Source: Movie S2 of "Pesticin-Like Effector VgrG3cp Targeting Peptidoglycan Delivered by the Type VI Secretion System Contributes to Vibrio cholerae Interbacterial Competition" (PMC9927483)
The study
The authors examine VgrG3cp, a protein from an environmental V. cholerae strain (E1) whose C-terminal end carries a predicted pesticin-like domain, and test what this region does when made inside other bacteria.

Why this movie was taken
It follows individual E. coli BL21 cells carrying a plasmid for TAT-VgrG3cpC, the C-terminal part of the protein fused to a signal that sends it to the periplasm. Cells sit on an LB agar pad with 0.2% L-arabinose, which switches on production. A companion movie (S1) shows the point mutant D867A. There is a single panel: cells in grey (transmitted light), with DiBAC4(3) in green, a voltage-dependent dye that enters depolarised cells and stains membranes. Imaging was at 37°C with a 100x objective, one image every 30 s for about 3 h; the printed clock appears to read hours:minutes:seconds. Scale bar 5 µm.

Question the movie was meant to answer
What happens, if anything, to the growth, division, shape and dye staining of the cells over 3 h of production?

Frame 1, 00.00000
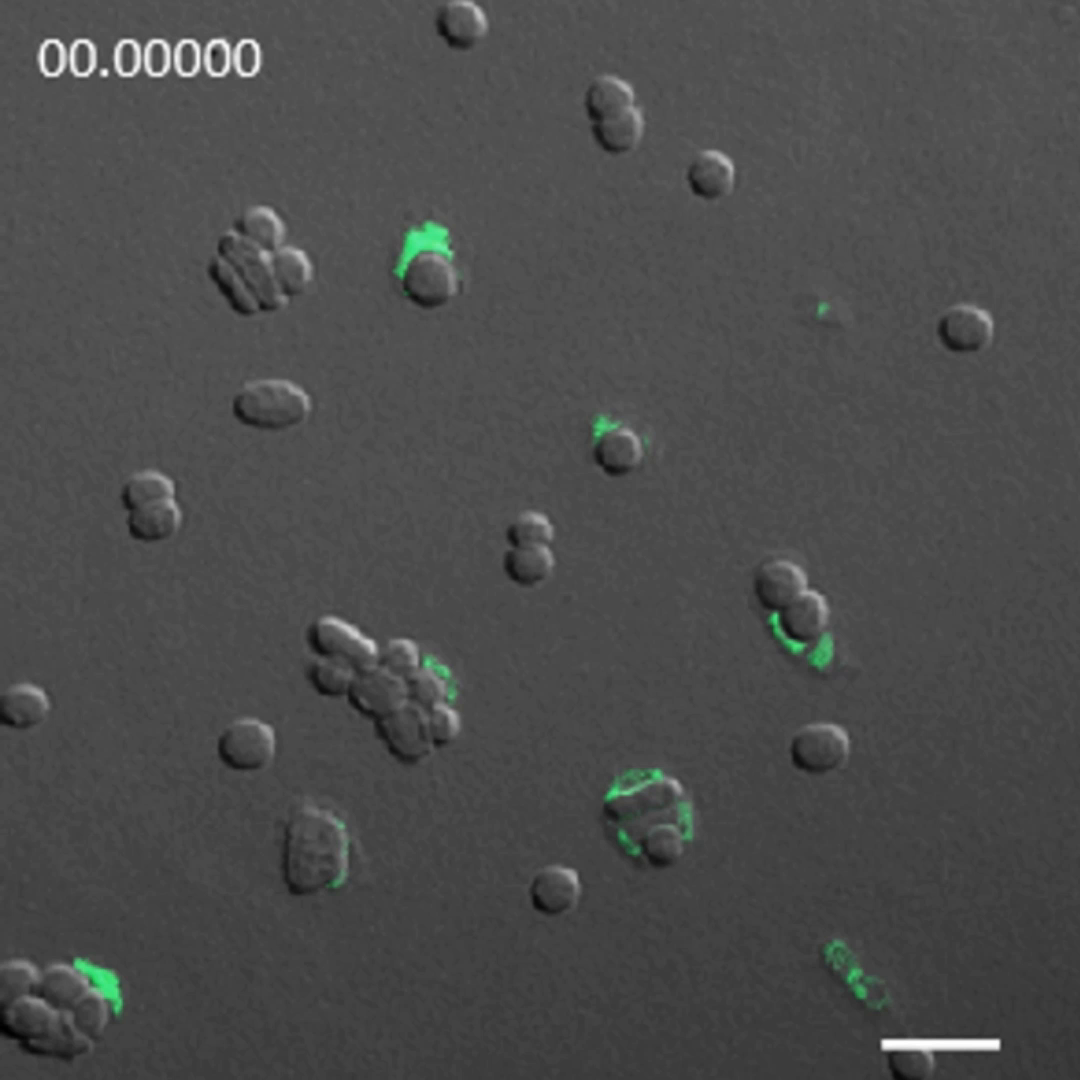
The E. coli envelope normally sets both shape and survival: a peptidoglycan mesh between the inner and outer membranes holds the cell as a rod about 1 µm wide against turgor, while the energised inner membrane keeps out anionic DiBAC4(3). Here arabinose drives production of VgrG3cpC, and the TAT system should export it, folded, to the periplasm, where the wall lies. Pesticin itself is a muramidase that cuts peptidoglycan's glycan strands, so the test is whether this related domain damages the wall from inside.

At clock zero the population is already abnormal. Most cells are single or paired spheres roughly 2 µm across, as expected when the wall no longer imposes a rod; only a few in the clusters, such as the narrow ones packed beside two spheres, remain rod-like. Toxin was therefore probably acting before filming, through earlier induction or leaky expression, although this frame cannot exclude another cause of rounding. The smooth spheres exclude the dye, suggesting that their inner membranes are intact and polarised. DiBAC4(3) instead marks ragged patches against some cells and a faint, collapsed rod-like remnant, probably exposed membrane from lysed neighbours or shed envelope. The paired spheres may be stalled or continuing divisions; one frame cannot tell.

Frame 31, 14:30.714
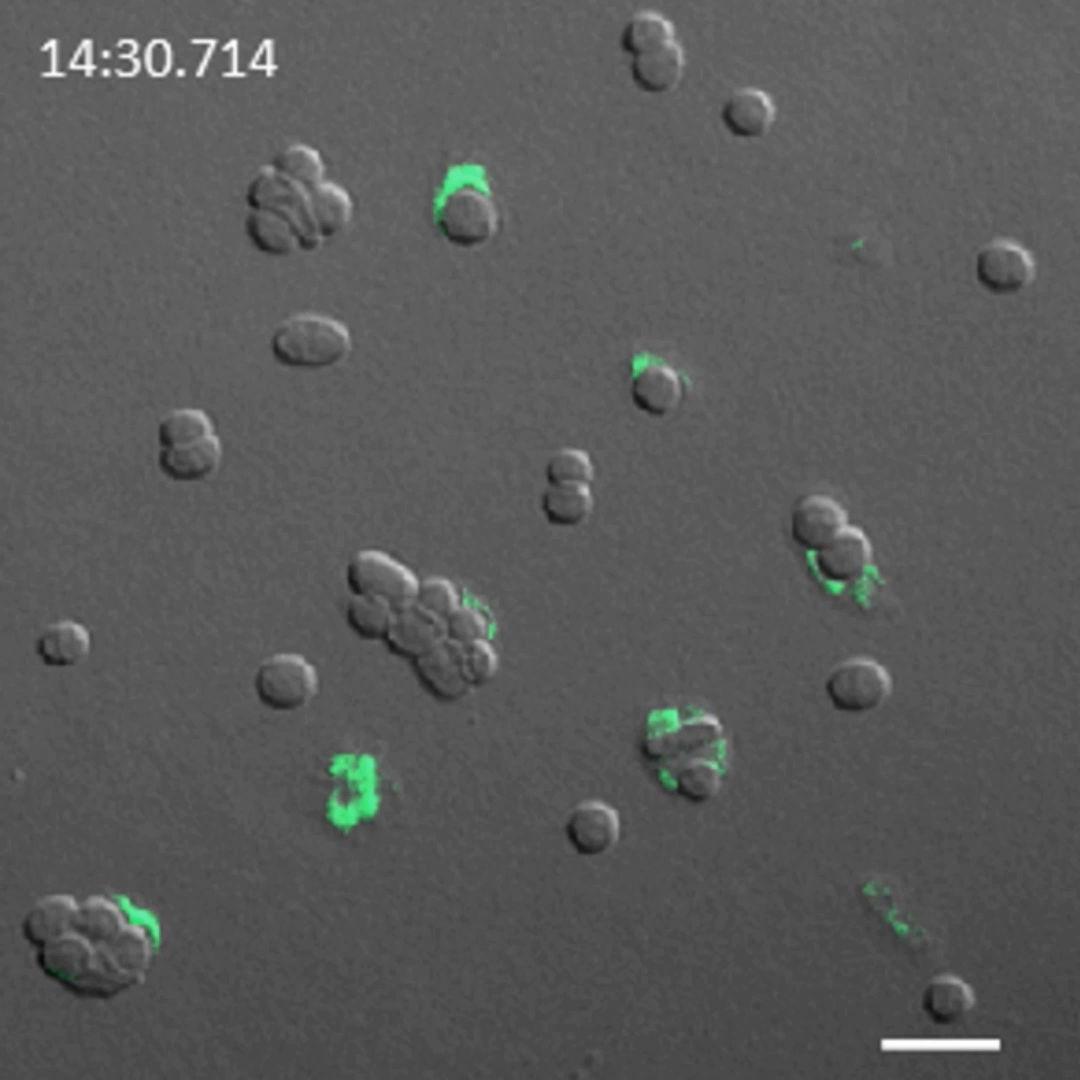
One weakened cell loses its envelope while most others keep their membranes sealed and swell. The large, granular oval cell, with a little dye at its rim from the start, keeps its relief until 4:01, and by the next image at 4:31 DiBAC4(3) floods it and the relief is gone. A ragged remnant persists for the next 10 min. Depolarisation alone would admit dye, but loss of body within 30 s points to lysis: probably the inner membrane ruptured, contents escaped and dye bound the exposed membranes. The rim dye does not build up beforehand, so nothing here warns of the rupture. This supports the idea that the earlier dye patches are remains of lysed cells.

The narrow rods in the upper cluster have meanwhile become broader and rounder, and the elongated cell in the central cluster has widened. Turgor is probably stretching a wall that no longer confines growth to length. The isolated spheres enlarge only slightly and remain dye-free, so shape loss precedes membrane failure in many cells. The tracked pairs stay paired, with no completed separation. The clock evidently reads minutes:seconds.

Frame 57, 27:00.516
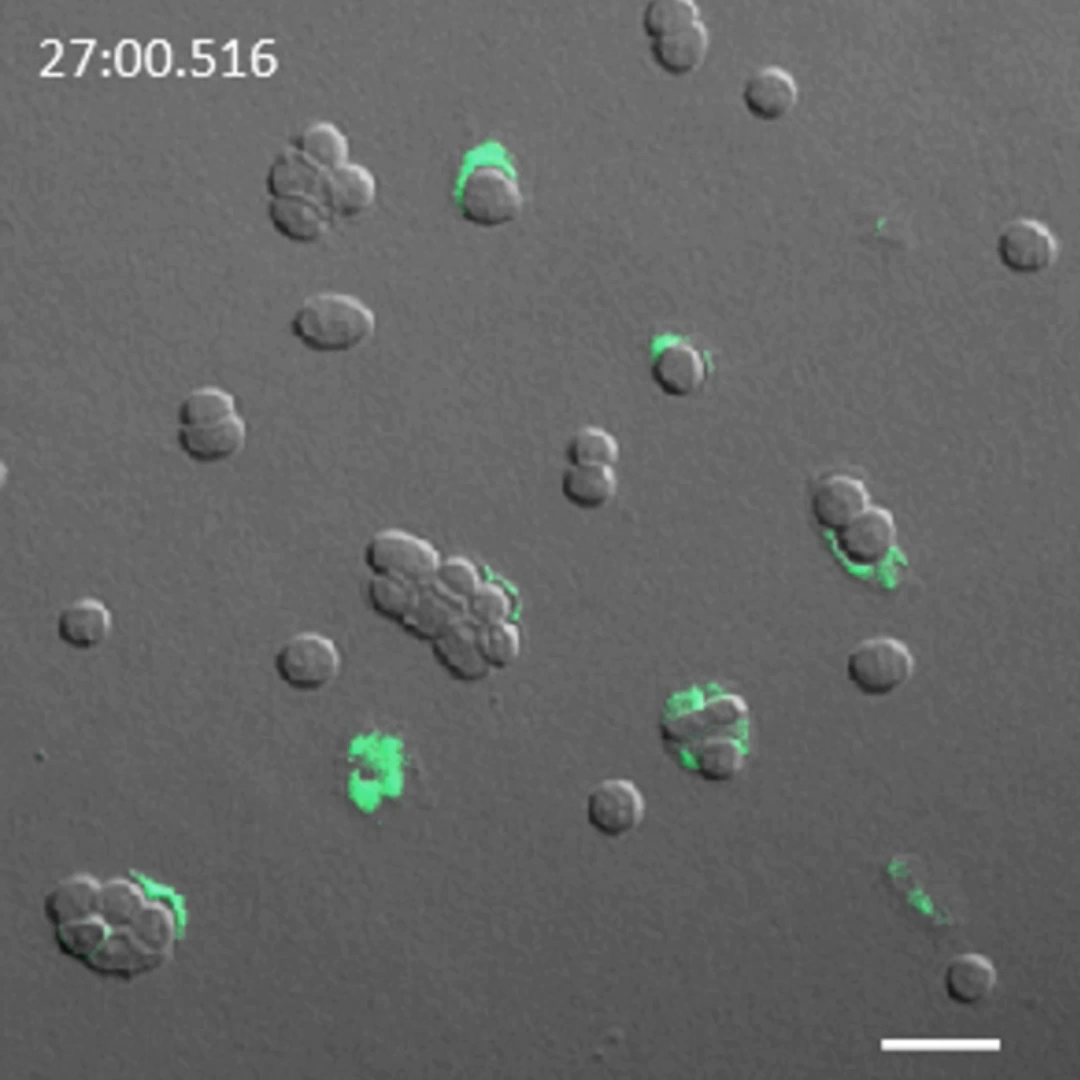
The surviving cells keep growing slowly without dividing, their volume going into girth rather than rod length. Over these 12.5 min, most of a doubling time for healthy E. coli in rich medium at 37°C, no tracked pair separates and no sphere visibly forms a new constriction. The pairs and the free oval cell become slightly broader, and the narrow cells in the upper cluster round up further, obscuring their rod outlines. This fits continued synthesis with a wall that no longer directs elongation or completes septation, though the movie cannot show whether the glycan itself is being cut.

Nearly all these cells still exclude DiBAC4(3), so their inner membranes remain energised despite the shape loss. One possible exception lies in the lower-left cluster: between about 20.5 and 22 min one cell draws in and becomes smaller and sharply outlined, and from about 23 min a little dye traces its edge. It may be shrinking or leaking, but it has not flooded with dye. The lysed cell's stained remnant persists.

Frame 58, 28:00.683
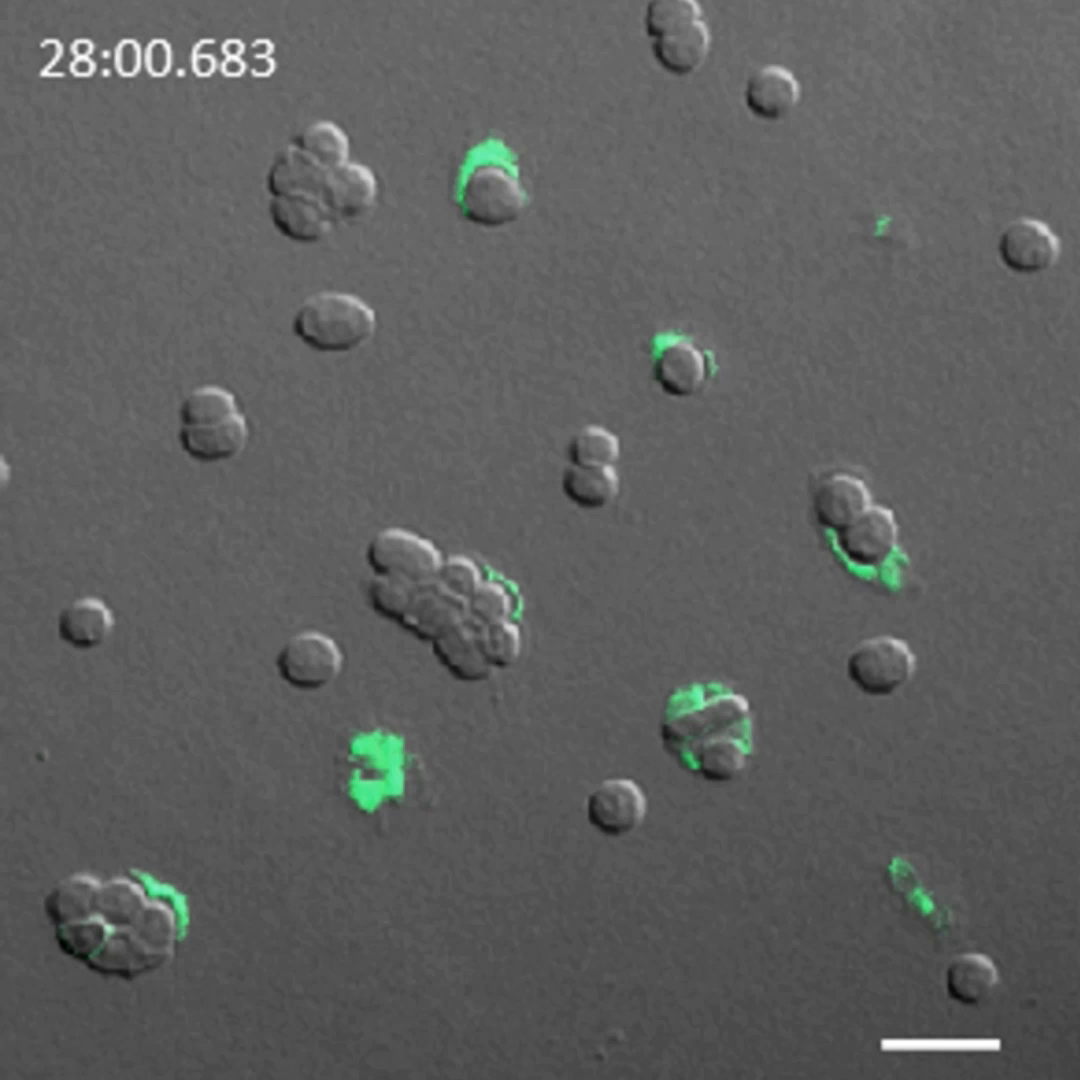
The population holds steady over this minute: no cell lyses, floods with DiBAC4(3), separates from its partner or measurably changes shape. The spheres, pairs and free oval cell stay dye-free, so their inner membranes can evidently stay energised for now, even with the rod shape lost.

The one place worth following is the small, sharply outlined cell in the lower-left cluster. DiBAC4(3) now traces more of its border and the junction with its neighbours, while its interior stays unstained. That could be early membrane leakage, or dye binding membrane debris trapped between cells. In the mixed cluster to the right, dye also looks clearer around the narrow cell, whose body still excludes it. Faint old remnants, including the collapsed rod, brighten at the same moment, as the image contrast of the whole field steps up, so part of both changes is probably display rather than new depolarisation. Neither cell can be called dying yet.

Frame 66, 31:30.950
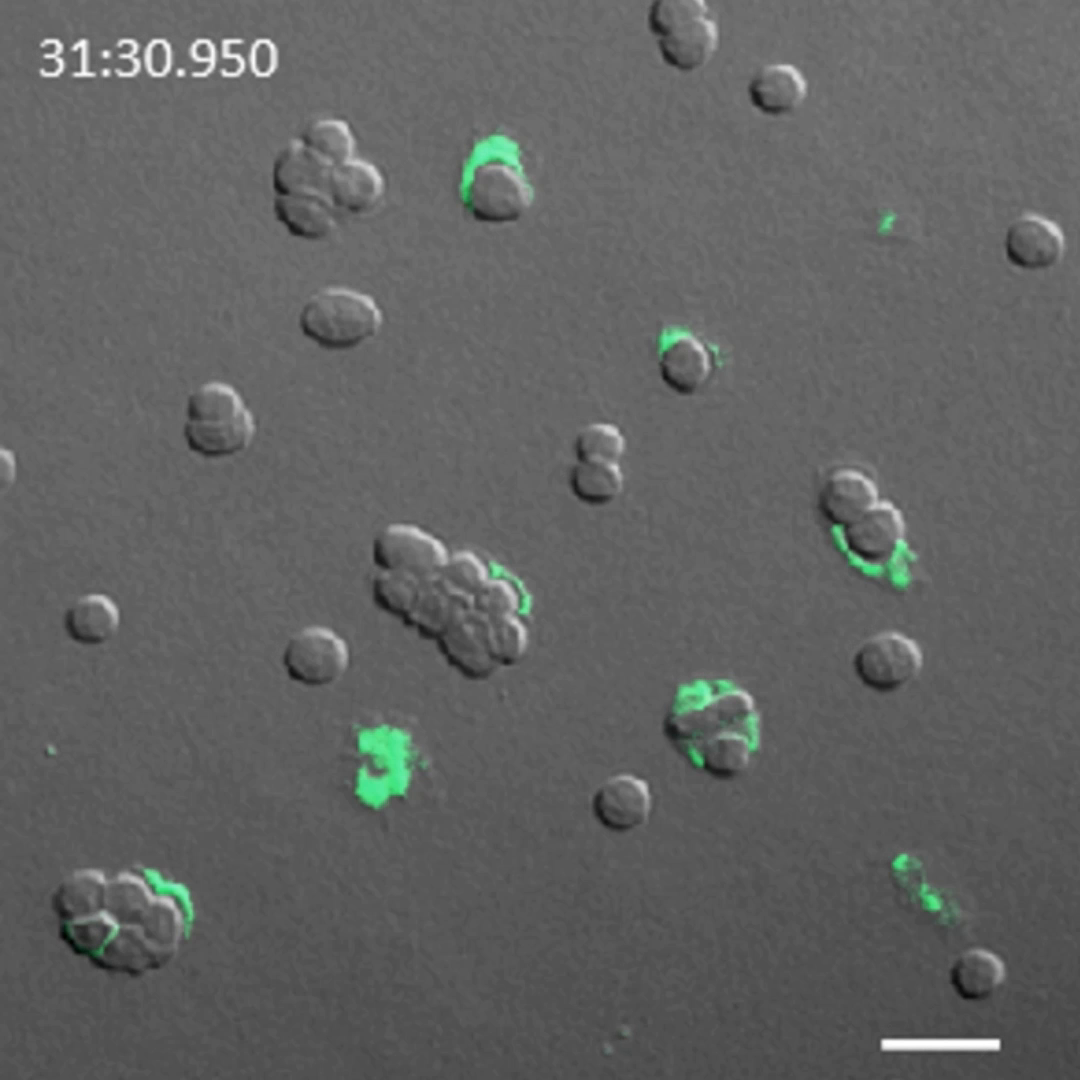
The surviving cells hold a slow, non-dividing state: over these 3.5 min none lyses, floods with DiBAC4(3) or separates from its partner, and any gain in girth is too small to distinguish from focus. Spheres, pairs and the free oval cell still exclude the dye, so they are evidently maintaining membrane potential without a rod-shaped wall. Continued respiration probably powers this, with enough residual wall or outer membrane to bear turgor.

The small cell in the lower-left cluster remains the exception. DiBAC4(3) now outlines its border a little more completely, although the line fades and returns along the way, and its interior stays unstained. A fully depolarised cell would normally take dye into its body, so membrane material trapped against it, or a limited leak, fits better than outright rupture. The narrow cell in the mixed cluster shows no progression, which weakens the suggestion that it was beginning to fail.

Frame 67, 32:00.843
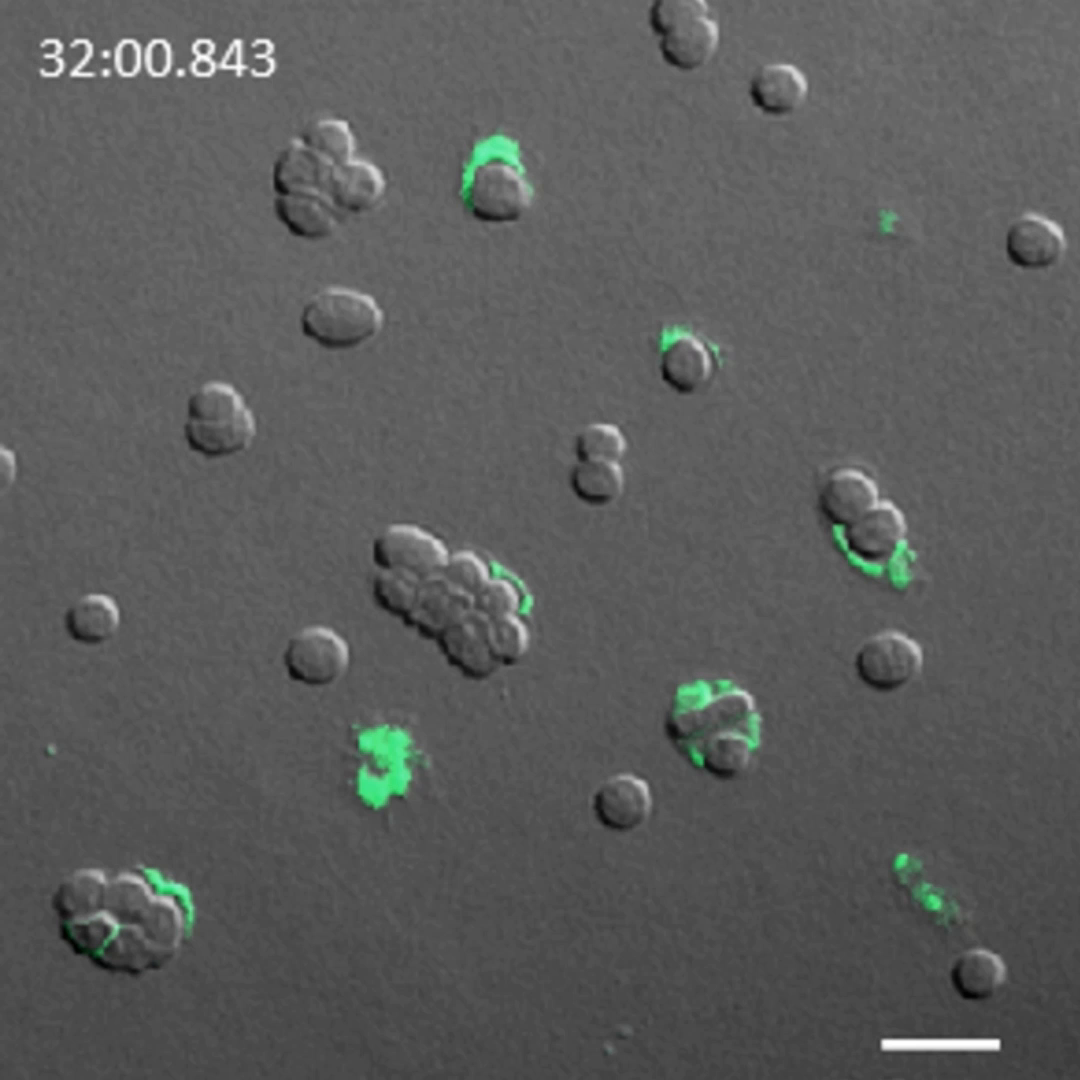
The system does not visibly change over these 30 s: no cell lyses, takes dye into its body, separates from its partner or alters its outline, and the spheres, pairs and free oval cell still exclude DiBAC4(3). Their inner membranes therefore remain energised despite the lost rod shape.

The small cell in the lower-left cluster keeps an unstained interior, and the dye along its border gains a little at most, in step with a slight rise in contrast over the whole field. It has looked abnormal for about 10 min without flooding, whereas the oval cell lysed between two successive images. That contrast argues against runaway membrane rupture and favours dye on membrane material wedged between neighbours, although a small leak that the cell offsets by respiration remains possible. The stained remnants elsewhere stay about as bright as before, so they report neither recovery nor further breakdown.

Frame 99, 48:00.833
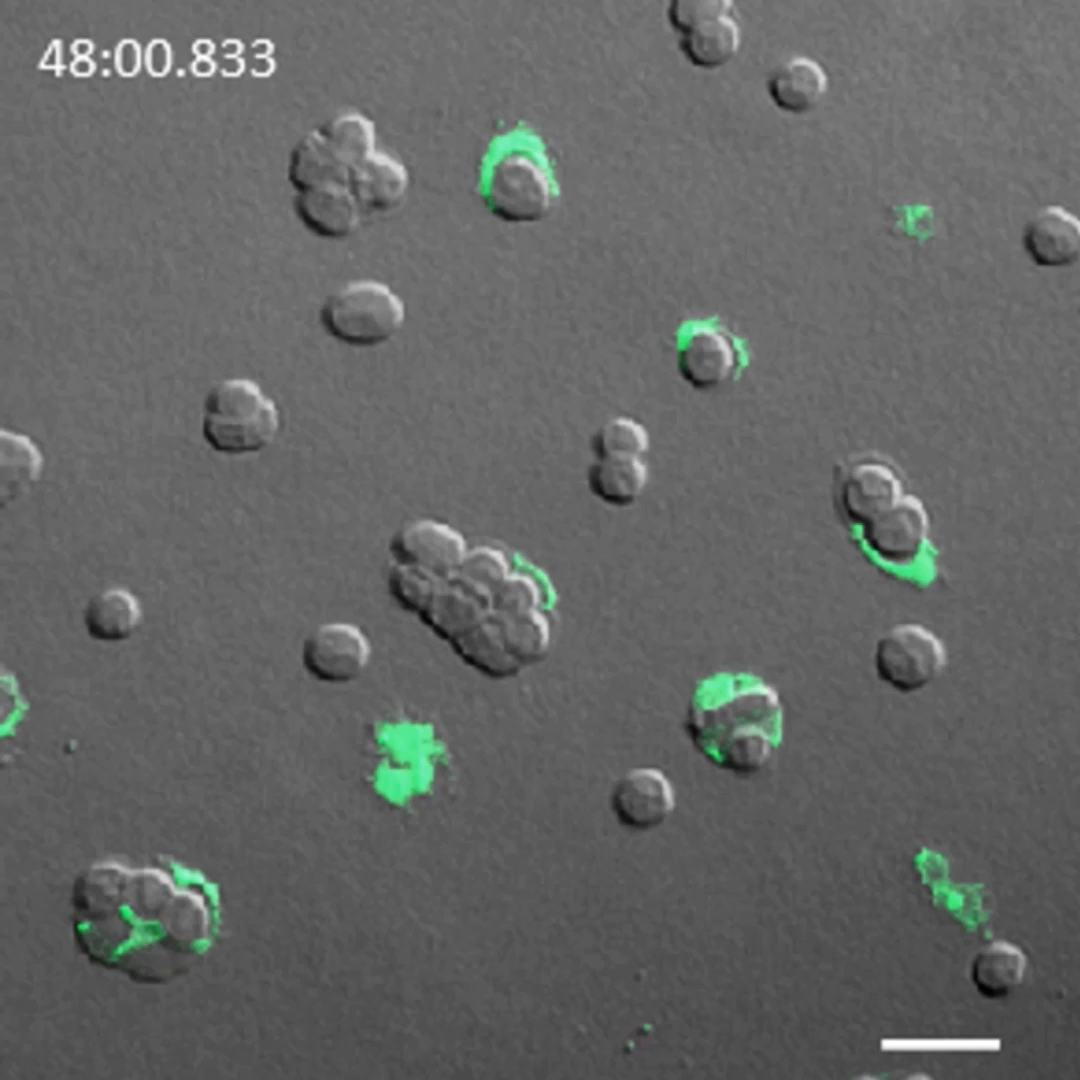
Two more cells lose their envelopes, both in the lower-left cluster. The large bottom cell goes first: intact at 32:30, by 33:00 its relief has faded to a pale ghost and DiBAC4(3) lines its borders with its neighbours, then settles around the cluster's right edge. As in the first lysis, a long stable phase ends between two images, as if a weakened wall gave way once turgor exceeded what it could hold. The small, sharply outlined cell follows. It keeps its crisp border until 47:31, about 25 min after it shrank and 14.5 min after its neighbour lysed, and by 48:01 the border and relief are gone and dye spreads over its place. That abruptness points to rupture, so the small cell was evidently still sealed during its long abnormal phase.

The three other cells in that cluster stay dye-free, so failure is cell by cell and does not spread at once to touching neighbours. Elsewhere, pairs remain undivided and growth is slight. Several spheres now show inner contours, possibly vacuoles or infolded inner membrane, though rising image contrast may contribute. The stained remnant at the left edge merely drifted into view.

